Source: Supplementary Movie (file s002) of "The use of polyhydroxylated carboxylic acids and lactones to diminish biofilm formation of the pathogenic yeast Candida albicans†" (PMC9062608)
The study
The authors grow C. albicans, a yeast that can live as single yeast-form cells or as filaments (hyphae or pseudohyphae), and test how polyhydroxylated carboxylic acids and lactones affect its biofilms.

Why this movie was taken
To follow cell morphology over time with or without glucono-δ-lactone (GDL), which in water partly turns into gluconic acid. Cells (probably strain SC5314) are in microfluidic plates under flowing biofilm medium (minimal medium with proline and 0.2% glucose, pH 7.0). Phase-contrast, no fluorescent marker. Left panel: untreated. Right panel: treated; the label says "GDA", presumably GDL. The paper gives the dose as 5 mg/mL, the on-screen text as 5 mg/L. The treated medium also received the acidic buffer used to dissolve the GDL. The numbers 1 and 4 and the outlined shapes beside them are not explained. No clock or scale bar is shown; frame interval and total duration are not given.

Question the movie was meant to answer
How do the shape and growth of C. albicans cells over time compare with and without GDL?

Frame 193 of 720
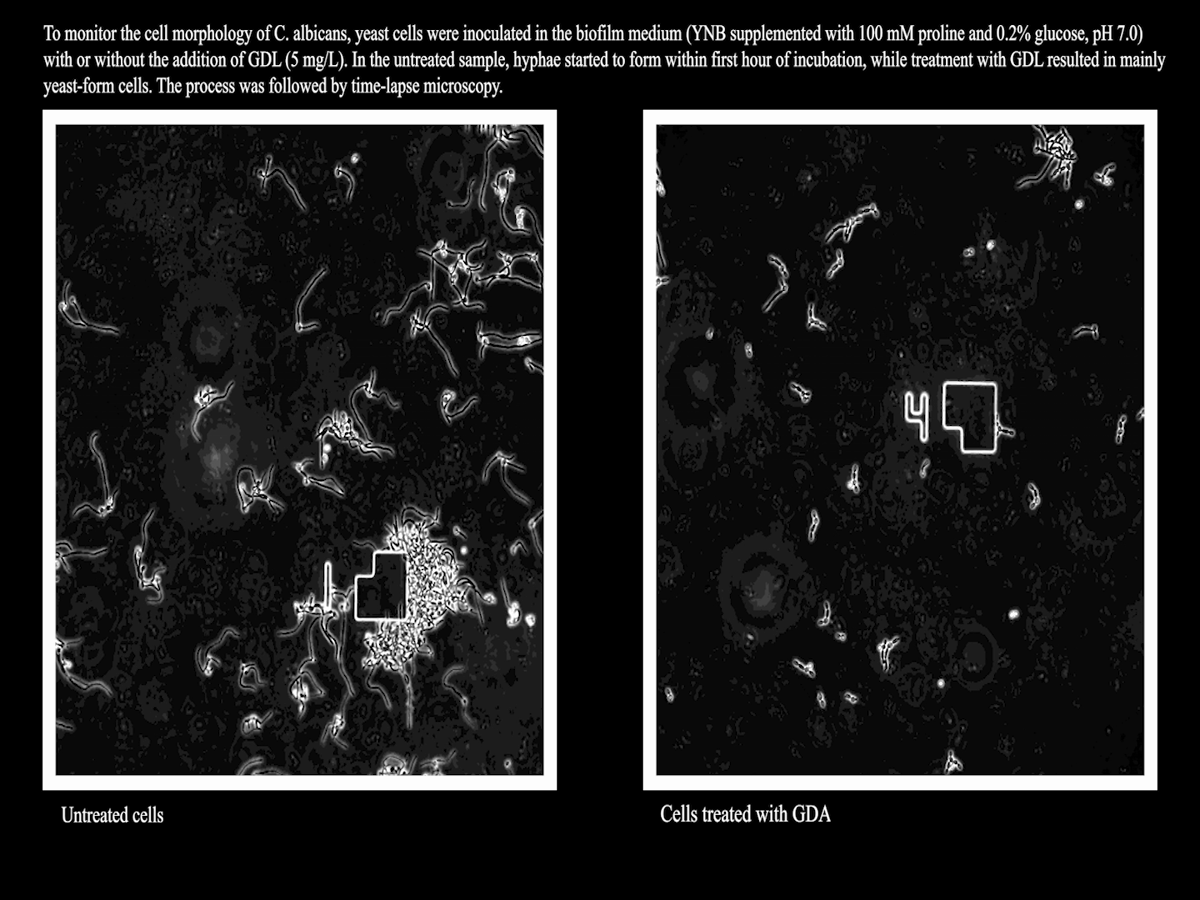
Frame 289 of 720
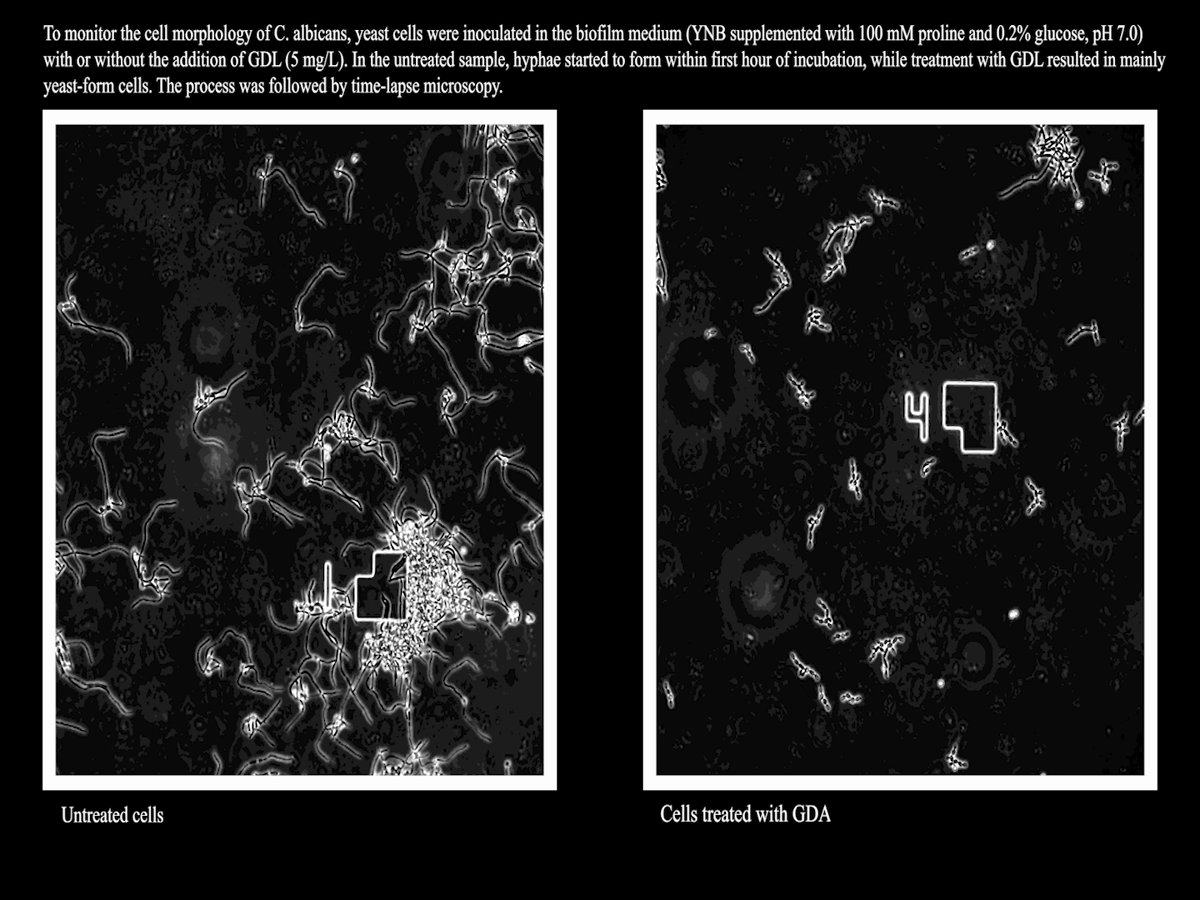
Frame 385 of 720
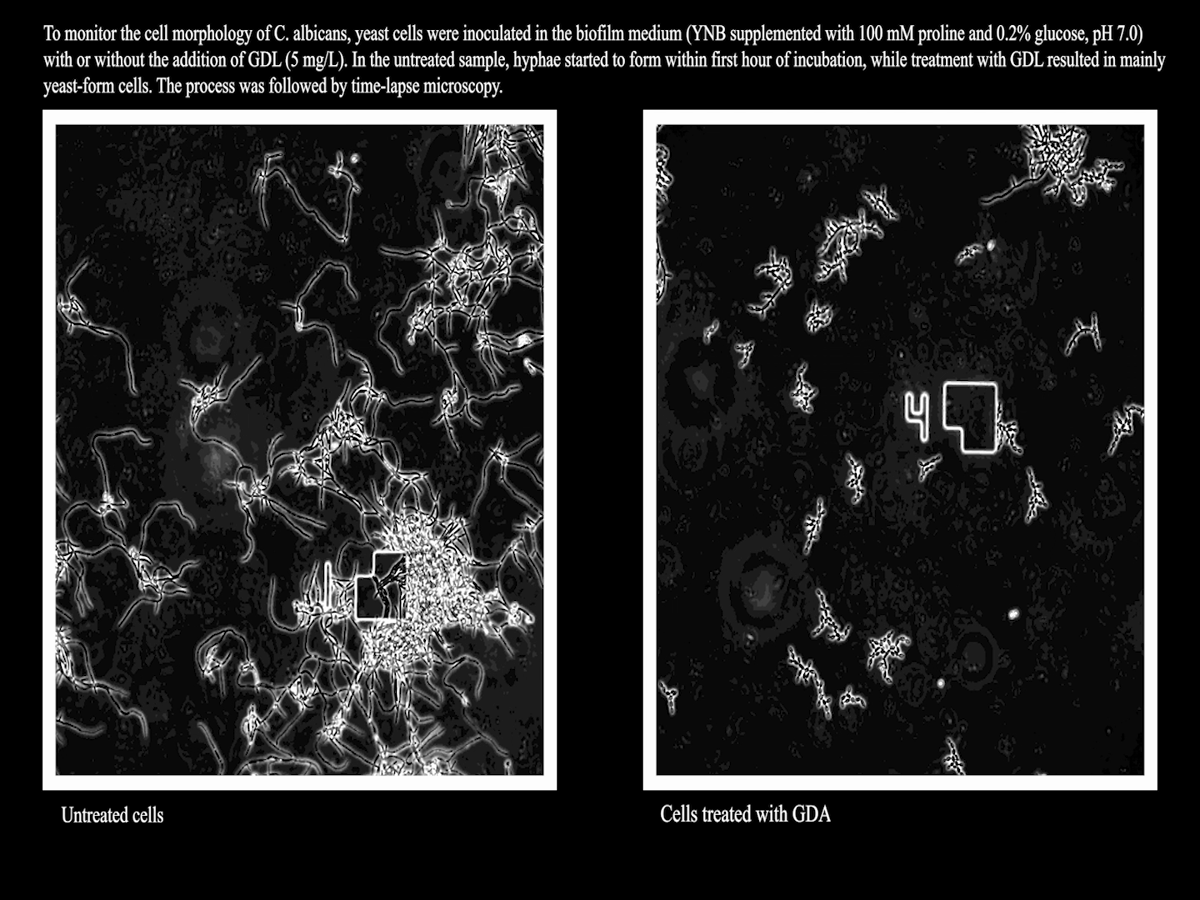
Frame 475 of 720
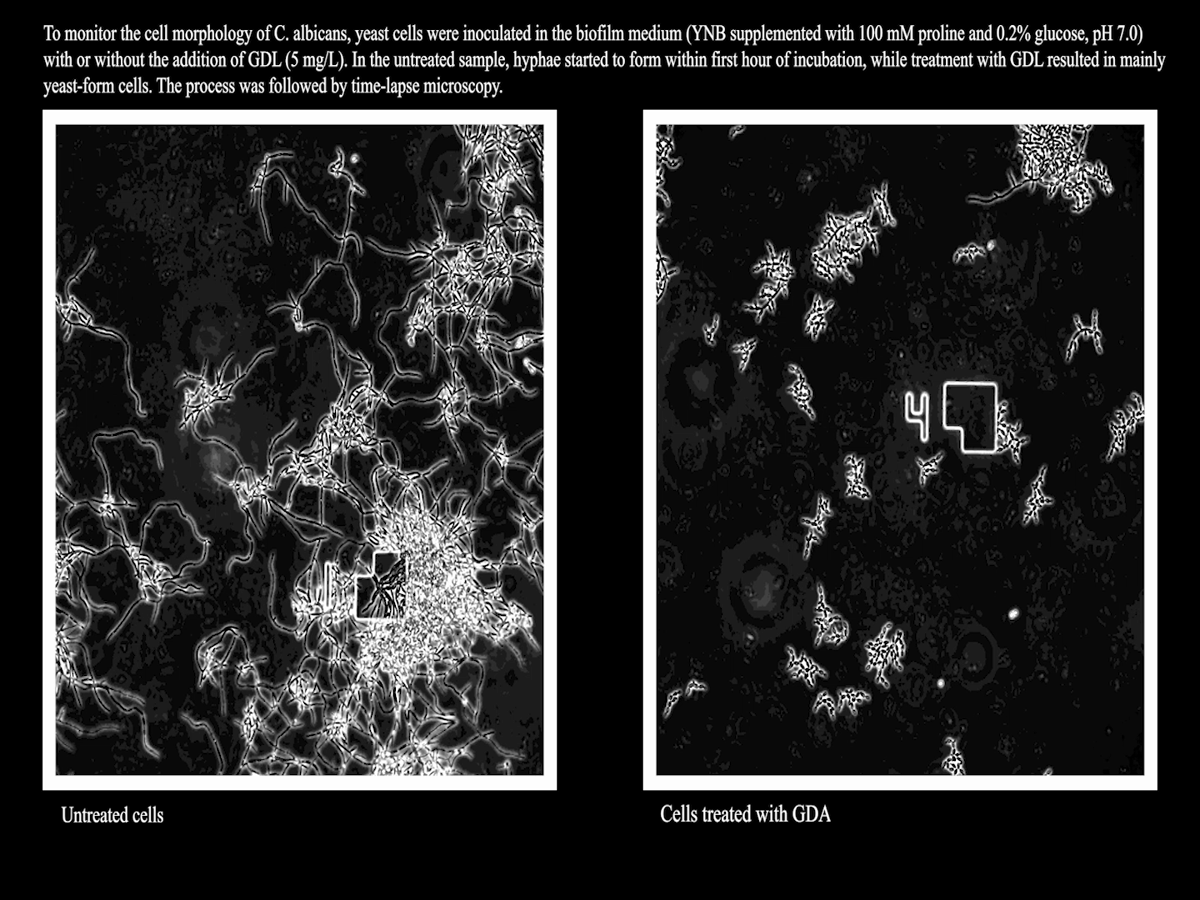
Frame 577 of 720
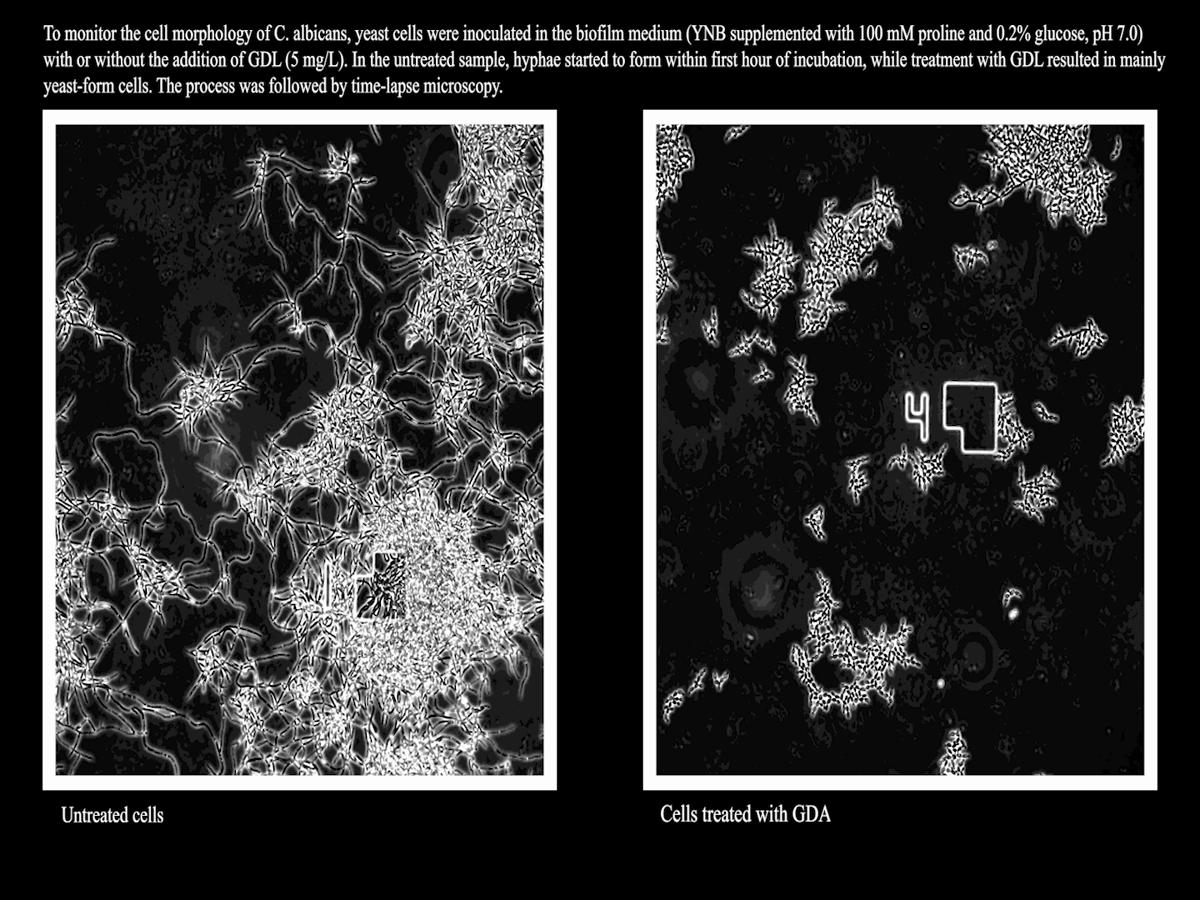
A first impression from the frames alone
Untreated hyphae enter the marker area and fill it, while treated yeast grow against the same kind of outline without entering. The untreated clump presses against the outline from frame 1, but the interior stays empty until about frames 226-247. Hyphae then enter, mainly from the clump side, and fill it. Even at frame 719 they can be seen individually there, as if in one thin layer, while the clump outside is unresolved. The treated interior is still empty at the end, although cells have been beside the marker since about frame 144 and a colony later lines its edge. If the marker is a shallow pillar or low-roofed feature, this would be an unplanned invasion assay: a narrow tip-growing hypha wedges in where budding cells cannot. In other work hyphae can push into soft elastomers. The marker's geometry is unknown, and the untreated edge carries far more cells, so density alone could explain the difference.

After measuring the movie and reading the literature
Hyphae squeeze into a chip marker; yeast don't
In one microfluidic field, thread-like Candida cells entered and filled the footprint of a raised chip marker (1 of 1), while in the one drug-treated field budding cells only grew along its edge (0 of 1), but far fewer treated cells touched that edge, so cell shape is not proven to be the cause.

What is missing comes first. The claim that cell shape decides entry needs the marker's height, matched edge contact and several markers per condition. None is available: there is one untreated marker (entered), one treated marker (not entered) and no second movie.

The observation itself is real. The movie holds about 30 true time points. The untreated marker is empty until two hyphae come through its lower edge at frames 191-215; two more follow at the upper and middle right by 239, and a first one from the sparse left side at about 455. By the end 83% of the interior has changed. The treated interior never changes by more than 0.3%, close to empty background, despite a slight image drift. Entry starts slightly earlier than the reader wrote, and treated cells touch the marker from the first frames.

The marker is very probably a physical obstacle. The clump is cut off straight at its wall in frame 1, the treated colony lies flat against its wall, and one untreated hypha was at first turned aside. Five isolated hyphae inside all show stronger edge-to-core contrast than about six free ones outside, without overlap. Three tips inside advance about 20% more slowly than three outside, read by eye. Two measurements go against a simple story: core darkness overlaps between inside and outside, and only one of the five interior hyphae is bounded by an unusually wide band. I infer growth under a roof feature; lifting of the roof and guidance of later hyphae are untested.

The comparison between conditions is weak. Untreated edge contact began at 120 um, treated at 9 um. Untreated cells made no entry in their first 937 um-steps; treated cells reached 1,197 in the whole movie. Depending on the baseline, no treated entry has a probability of about 0.002 to 0.1. Fewer cells, weaker pushing under GDL or acid, or a different clearance remain open.

The source paper does not discuss this, although Fig. 5d shows filaments inside one marker and Fig. 5c an empty one. The kind of behaviour is known: filaments penetrate PDMS with about 30% slower growth (PMC7488538) and follow walls, enter gaps and indent PDMS (PMC4371639). What remains is one field in which hyphae filled a chip marker's footprint, and a practical caution that such markers may not exclude hyphae.

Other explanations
1. Fewer cells at the edge explain the treated result (about 40%). FOR: untreated cells also made no entry in their first 937 um-steps against 1,197 for the whole treated movie. Four entries in 1,612 um-steps (to 263) predict 3.0 treated entries, Poisson P(0) about 0.05. Sparse left edge: first entry at about 455 after 484-526 um-steps predicts about 2.3-2.5, P(0) about 0.08-0.10; that late entry may also have been eased by earlier ones. AGAINST: from 191 on, 4 entries in about 675 um-steps predict about 6, P about 0.002, but crowding differs greatly and the start was chosen after seeing the data. No one of these settles it.
2. Surface print with no height (under 5%). AGAINST: clump and colony stop straight at the wall.
3. Recess with a higher roof (about 10%). AGAINST: no loaded cell inside either marker; interior looks thinner than outside. No z data.
4. Hyphae pass over or under the marker in open medium and overlap it only in projection (about 15%). AGAINST: contrast changes at the wall and other cells are excluded. Overlapping core levels and widths weaken this argument.
5. Different clearance of the two markers, or GDL, acid or slower growth reducing push regardless of shape. Cannot be tested: one marker and one chamber per condition.

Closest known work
Nearest: PMC7488538 (opened by passages). C. albicans filaments penetrate PDMS, with a threshold near 200 kPa, about 30% slower extension inside about 100 kPa PDMS, and buckling. Same: hyphae entering elastomer, slower inside. Differs: growth through bulk PDMS from microwells; here probably between a roof feature and the floor. Left as new: only the filling of a commercial chip marker's footprint, in one field.
PMC4371639 (opened by passages): hyphae in PDMS-glass chambers follow walls, grow into gaps and indent PDMS by 0.95 um. Same: deflection, gap entry. Differs: no filled pillar footprint in passages read.
PMC12884456 (opened by passages): C. albicans in a CellASIC Y04E plate; passages returned do not mention marker entry.
PMC7643834 (opened by passages): AFM of hyphae growing on silicone; no ingrowth in passages read.
PMC8092280 (not opened; abstract): hyphae of other fungi in 1 um channels.

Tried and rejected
Frame-by-frame timing: only one frame in 24 is a new image. Flat print: rejected by wall exclusion. Dark core and wide band as marks of a gap: withdrawn as general claims, since core levels and widths overlap outside hyphae and only 1 of 5 is wide. Contrast as proof of growth inside PDMS: rejected, edge-filtered movie. Digits as second markers: digit 1 is too narrow to resolve an interior; the digit 4 signal is sub-pixel drift. Contact-normalised rates: P from 0.002 to 0.1 depending on the baseline. Five searches on chip geometry or confined growth gave no height data for this plate and no report of this event.

